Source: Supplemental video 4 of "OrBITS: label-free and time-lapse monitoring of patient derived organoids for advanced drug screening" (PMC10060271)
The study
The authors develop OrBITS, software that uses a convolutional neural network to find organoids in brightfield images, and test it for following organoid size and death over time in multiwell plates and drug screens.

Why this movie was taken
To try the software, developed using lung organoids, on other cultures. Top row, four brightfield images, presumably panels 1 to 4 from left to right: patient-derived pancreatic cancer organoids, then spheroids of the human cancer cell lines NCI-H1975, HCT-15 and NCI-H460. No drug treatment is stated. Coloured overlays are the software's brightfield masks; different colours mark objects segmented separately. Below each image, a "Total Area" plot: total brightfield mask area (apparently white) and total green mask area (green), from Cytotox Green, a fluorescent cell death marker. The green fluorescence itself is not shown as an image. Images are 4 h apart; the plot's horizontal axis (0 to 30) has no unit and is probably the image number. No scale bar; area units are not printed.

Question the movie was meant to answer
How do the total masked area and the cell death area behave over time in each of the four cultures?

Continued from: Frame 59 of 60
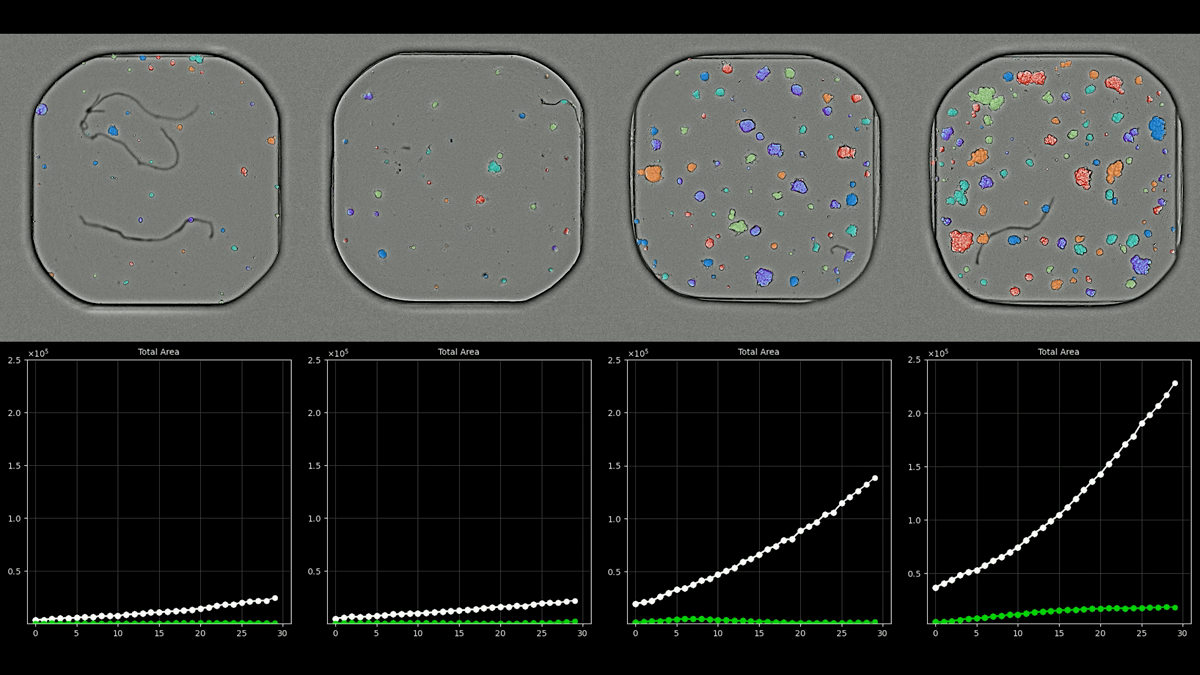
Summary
Tumour cells that divide while holding on to their neighbours turn dispersed cells and clumps into multicellular bodies. Projected area reports the net result of division, aggregation, compaction and loss; Cytotox Green reports cells with leaky membranes. Most clusters enlarged close to where they sat, pointing to local proliferation; one pancreatic organoid at the wall grew about fivefold in area without joining a neighbour. Clusters also moved and fused from early on: HCT-15 neighbours joined by 24–32 h and rounded by 48 h, and many spheroids in both denser cultures became joint, lobed bodies from about 64 h.

By 116 h, area had risen from about 0.20 to 1.39 × 10⁵ in HCT-15 and from 0.37 to 2.28 × 10⁵ in NCI-H460, roughly 7- and 6-fold. The pancreatic and NCI-H1975 cultures rose from about 0.05 to 0.24 and 0.22 × 10⁵. Their large fold gains show that sparse founders, rather than inactivity, probably explain much of their small area. Detectable death never outweighed growth, although proportional growth eased in the two denser cultures.

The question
Total masked area rises over the movie in all four cultures, without a plateau by 116 h (frames 1–59). Cytotox Green area stays near zero in the pancreatic culture. In NCI-H1975 it is near zero until about 108 h, then rises to about 0.02 × 10⁵, roughly a tenth of total area (frames 55–59). In HCT-15 it rises to about 0.05 × 10⁵ by 24–32 h, then returns to near zero by 80 h (frames 17–41). In NCI-H460 it climbs from about 0.04 and levels off near 0.18 × 10⁵, falling from about one-seventh to one-twelfth of total area (frames 33–59).

The movie answers the area question clearly for these wells, but true growth and death only partly: each culture is one well, fluorescence is not shown, and edges, overlap and missed cells affect masks. In the vehicle-treated NCI-H460 well of another movie from this paper, area does level off and dead area then climbs, so the absence of a plateau here may only mean the recording ended first.

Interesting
First, HCT-15's dead area disappears, NCI-H460's persists and NCI-H1975's appears only at the end, as one small body darkens and another fades. HCT-15 may lose a fragile early population and clear its corpses, whereas NCI-H460 keeps corpses or replaces them. The differences are clear; the causes are uncertain. Tracking individual dye-positive cells, with a caspase reporter, would separate these.

Second, the square root of area rises almost linearly in HCT-15 throughout and in NCI-H460 from about 48 h. Division concentrated in an outer rim could produce this, but so could overlap, or area from many small spheroids. Low confidence; EdU or Ki-67 in cleared spheroids, with single-spheroid volumes, would test it.

Third, clusters move as well as grow. A pancreatic organoid travels about a fifth of the well's width after 60 h while others stay put, and an HCT-15 spheroid closes on its neighbour mainly by moving, then fuses and rounds. NCI-H460's largest clump becomes irregular just when neighbours join it, at about 68 and 88 h, so its lobes record fusion rather than weaker adhesion. Movement and fusion are clear; whether cells drive the movement is uncertain. In chick intestinal organoids, some migrate, and inhibiting ROCK prevents fusion without fully stopping migration (PMC6514079), so myosin or ROCK inhibition with E-cadherin staining would test it.

